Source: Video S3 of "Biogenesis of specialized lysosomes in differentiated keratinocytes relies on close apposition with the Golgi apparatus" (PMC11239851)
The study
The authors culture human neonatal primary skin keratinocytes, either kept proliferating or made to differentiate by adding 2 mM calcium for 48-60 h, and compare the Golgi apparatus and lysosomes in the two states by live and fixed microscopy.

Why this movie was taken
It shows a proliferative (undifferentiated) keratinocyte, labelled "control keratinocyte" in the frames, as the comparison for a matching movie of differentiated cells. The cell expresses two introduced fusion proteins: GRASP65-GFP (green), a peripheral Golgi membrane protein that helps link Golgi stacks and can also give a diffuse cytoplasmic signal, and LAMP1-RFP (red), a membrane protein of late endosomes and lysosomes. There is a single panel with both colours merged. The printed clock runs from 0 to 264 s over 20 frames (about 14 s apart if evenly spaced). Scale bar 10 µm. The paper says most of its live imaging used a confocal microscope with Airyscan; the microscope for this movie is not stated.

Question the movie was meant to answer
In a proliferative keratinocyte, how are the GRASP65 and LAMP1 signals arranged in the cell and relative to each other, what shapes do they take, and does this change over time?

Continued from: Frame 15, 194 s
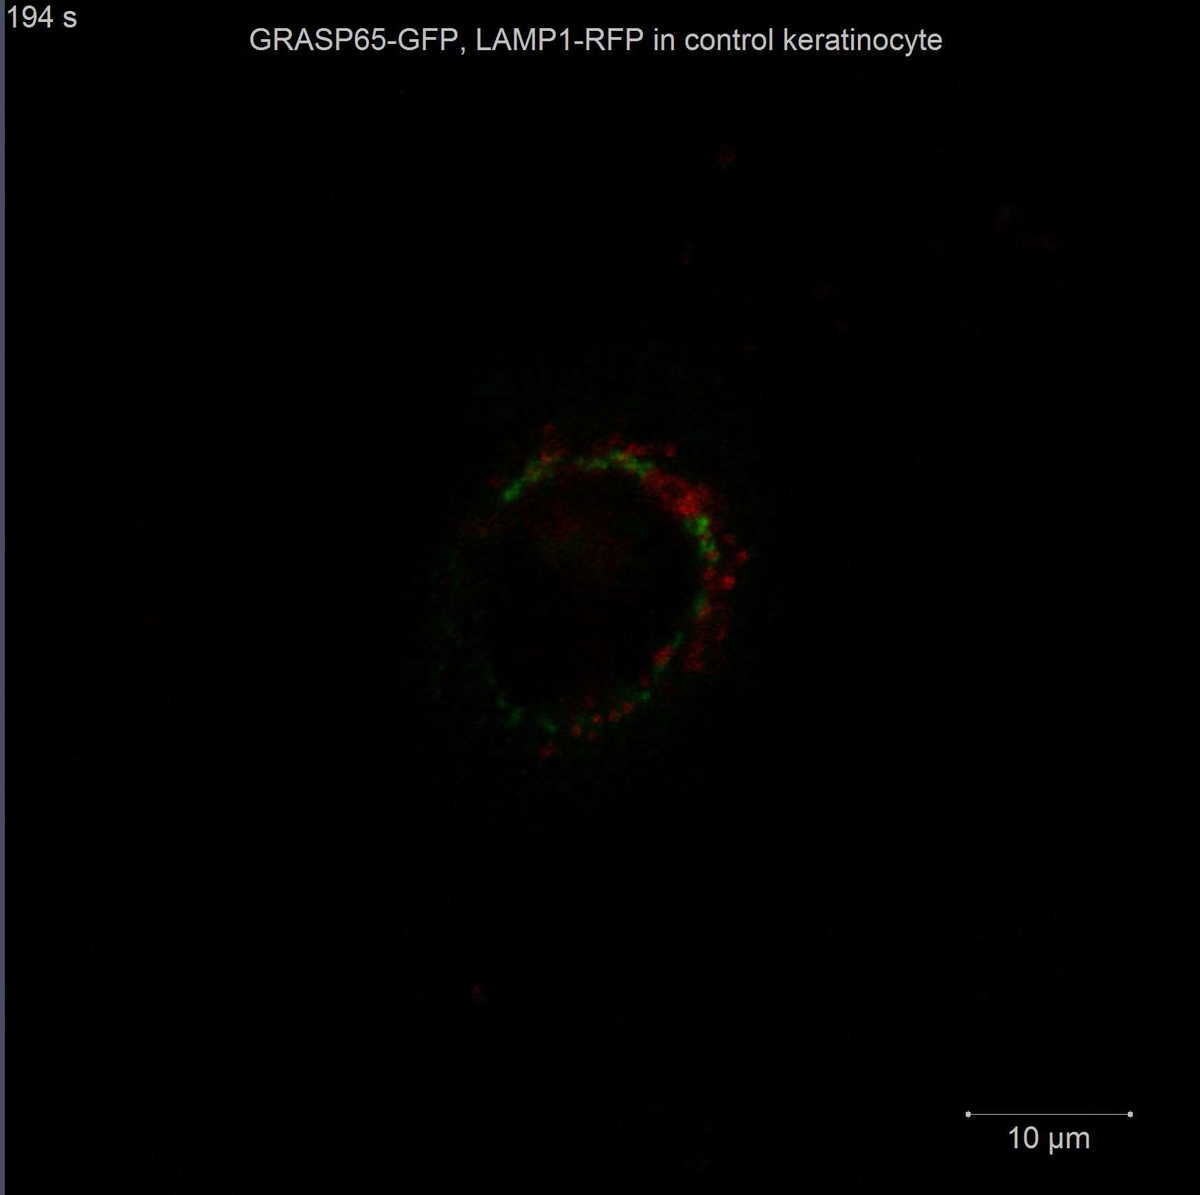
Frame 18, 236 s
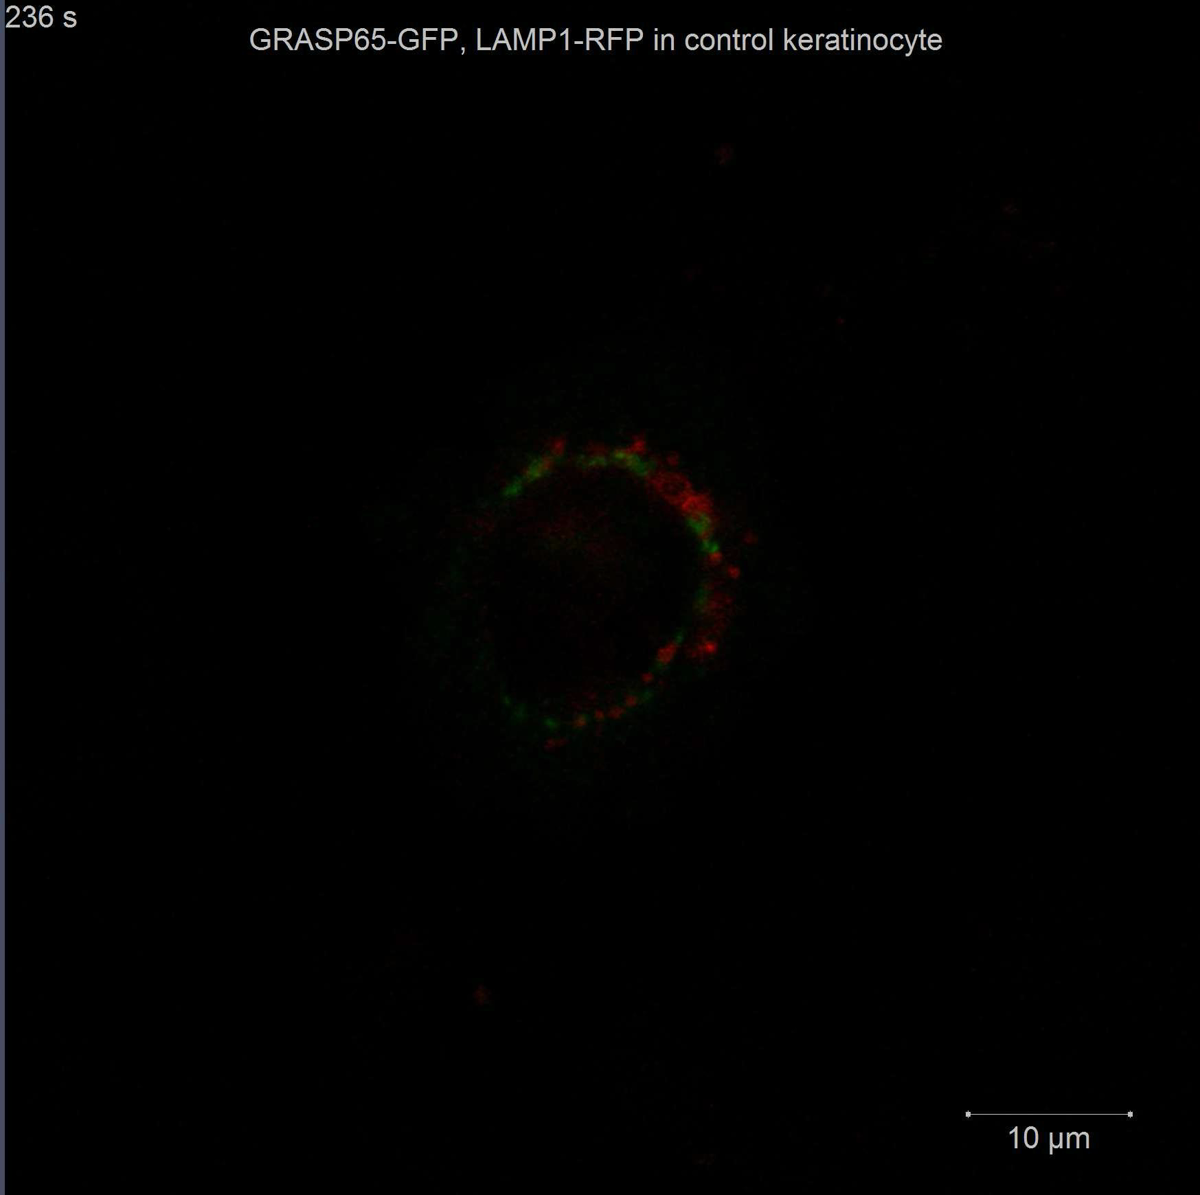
The lysosomes keep regrouping around a Golgi that keeps its order, and the LAMP1 ring in the large clump outlasts every grouping around it. Its walls are about 1 µm apart across the short axis and 2 µm along the long one, with a dim centre, much as early in the recording. A single enlarged late endosome or lysosome with an unlabelled lumen would persist like this; several smaller organelles packed around a gap would have to hold their arrangement while their neighbours exchange. This resolution still does not decide.

Elsewhere on the rich flank, the diffuse lower cluster gathers into a bright compact spot from 208 s, while the outer puncta beside the Golgi chain are replaced by others, still within about 2-3 µm of it. Brief motor-driven moves or focus changes could account for these.

GRASP65 pieces keep their order and the lower-rim beads largely keep theirs. The GRASP65 signal is down to about a third of its starting level. The loss is smooth and shared by Golgi and cytoplasm, so it is mainly bleaching, not loss of Golgi. The cell edge stays active: a rounded bulge stands out beyond the upper part of the sparse flank at 222-236 s, like smaller ones that came and went elsewhere. They look like blebs, which would fit a contracting cell, but membrane is not labelled.

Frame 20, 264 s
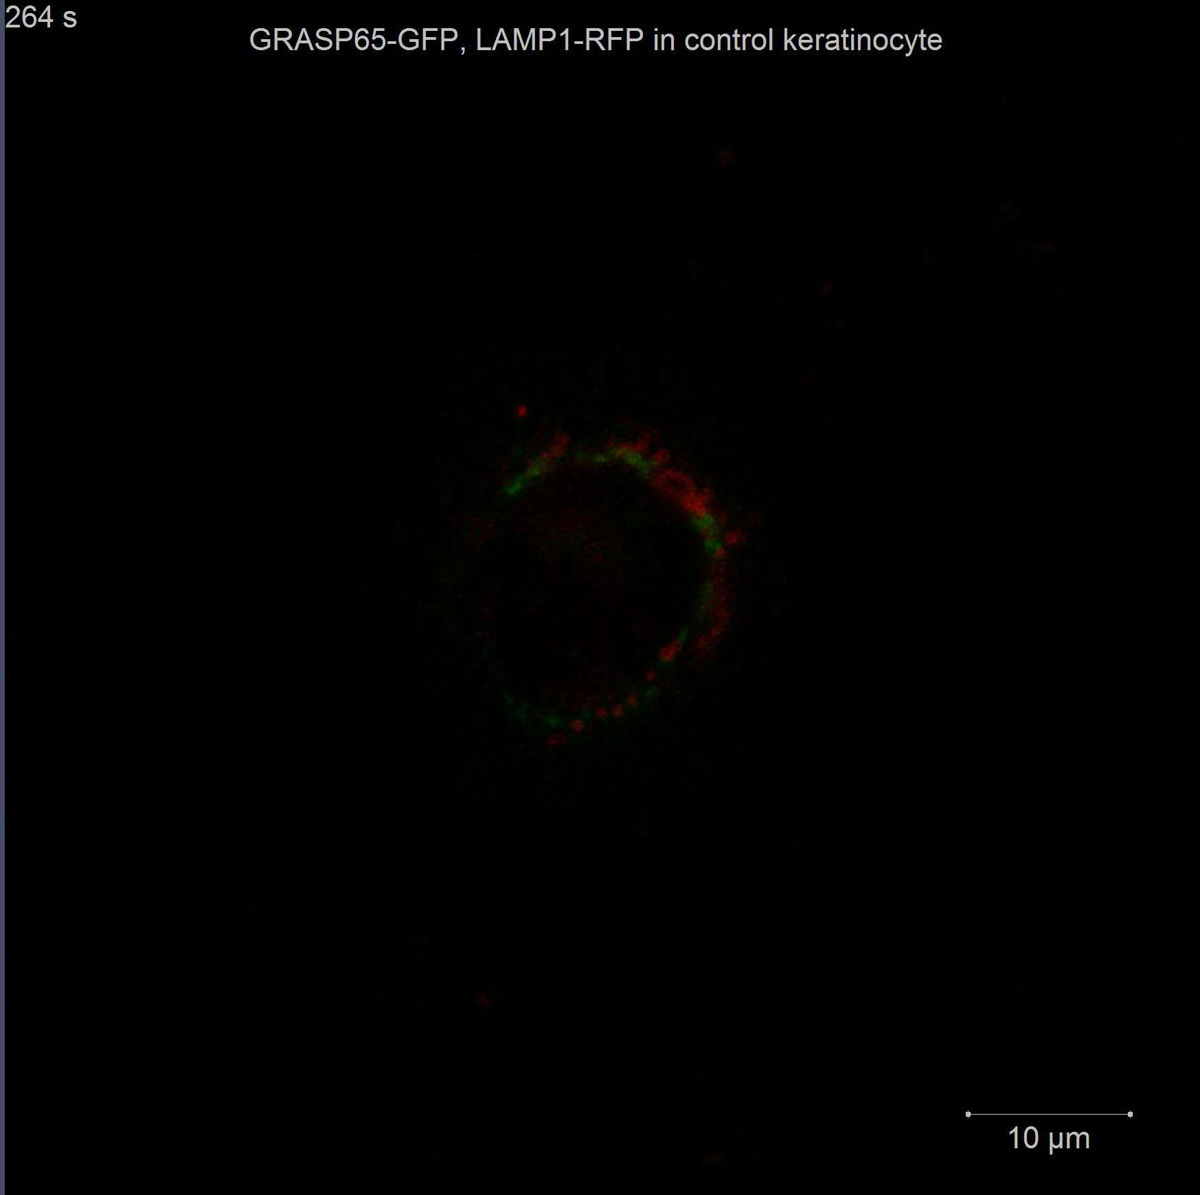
The lysosomes keep regrouping to the end of the recording, while the Golgi pieces hold their order on a nuclear rim that has grown rounder. The LAMP1 ring in the large clump is rounder at 250 s and more elongated along the nucleus at 264 s, one more swing in a shape that has varied throughout. Its survival for the whole recording favours one enlarged, deformable late endosome or lysosome, though a stable packed group could look the same.

The compact LAMP1 spot on the lower flank loosens by 250 s into a diffuse band beside the Golgi. A bright punctum appears about 3 µm beyond the Golgi on the upper side by 264 s. It was absent 14 s earlier, so it either made a fast motor-driven run outward or entered focus; no path is visible.

The lower-rim beads largely keep their order. The rim beside the sparse flank has come in by about 2 µm in all and the cell edge beyond it by about 4 µm, while the rich flank has shifted outward by about 1 µm; cell retraction with nuclear rounding is the likely cause, with focus or stage drift perhaps adding to it. Over these 264 s, the proliferative cell therefore keeps a polarized perinuclear Golgi with closely apposed, mostly separate lysosomes that rearrange locally without net dispersal, even as its outline changes.

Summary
This proliferative keratinocyte keeps its Golgi and its late endosomes/lysosomes gathered around the nucleus, close enough for short transport steps but as largely separate compartments. GRASP65 marks curved Golgi pieces and spots along the nuclear rim, probably sections of a winding ribbon. LAMP1 organelles cluster just outside them or in the gaps, and both are sparse along one flank (0 s).

The Golgi pieces flex but keep their order along the nuclear rim. Lysosomes rearrange beside them. On the rich flank they loosen by 28 s, form a row at 69 s, a nearly continuous band at 153 s, separate puncta at 194 s and a diffuse band at 264 s. Motor-driven moves with pauses probably explain this, with focus changes contributing. The large clump, including a LAMP1 ring, persists throughout, and LAMP1 beads along the lower rim largely keep their order from 153 s. No net dispersal occurs.

The cell itself is not static. Its edge beyond the sparse flank and lower rim draws in by about 4 µm, the Golgi spots there move inward by about 2 µm, and the perinuclear ring goes from about 18.6 by 13.9 µm to about 17 by 14.7 µm. Retraction with nuclear rounding is the likely cause, though a focus change could contribute. GRASP65 falls to about a third and LAMP1 to about half of the starting signal, smoothly, mainly by bleaching.

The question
In this cell, GRASP65 forms short curved strips, loops and spots hugging the nucleus. LAMP1 forms puncta, irregular clumps and, from the start, a ring-like profile. The two abut with limited overlap: about a fifth of the GRASP65 area coincides with LAMP1 at 0 s, and about 30-40% from 194 s on, when fading GRASP65 makes the figure less secure. The adjacency persists while the LAMP1 groupings change.

The movie answers the arrangement and its persistence over 264 s clearly for one cell in one optical section. It answers shape and dynamics only partly: it cannot show whether the Golgi pieces are connected, follow individual lysosomes reliably at 14 s intervals, or separate contact from mixed membranes where overlap appears. It says nothing about differentiated cells.

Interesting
1. The LAMP1 ring, about 1 by 2 µm between its walls, is present from 0 to 264 s and changes shape while neighbours come and go. It could be one enlarged late endosome or lysosome, or organelles packed around a gap; its persistence makes me favour the first. Fast z-stacks with a fluid-phase lumenal dye, or correlative electron microscopy, would decide.

2. Lower-rim LAMP1 beads sit among Golgi spots, largely keep their order from 153 to 264 s and move inward with them, while rich-flank organelles regroup. This could mean local tethering to the Golgi or nuclear envelope, few active motors there, or simply being carried by a reshaping nucleus. I am fairly sure of the difference, unsure of its cause. Tracking at about one frame per second with labelled microtubules and nucleus, then motor inhibition or contact-site reporters, would test it.

3. Both organelles are sparse on the same nuclear flank, suggesting shared positioning by the microtubule organizing centre, and the cell edge retracts on the side bordering that flank. This may be a migrating cell drawing in its rear, or a cell rounding up under illumination; rounded edge bulges would fit contraction. The asymmetry is clear in this section but may not hold in three dimensions. Z-stacks with centrosome and membrane labels, nocodazole treatment and a lower light dose would test this.

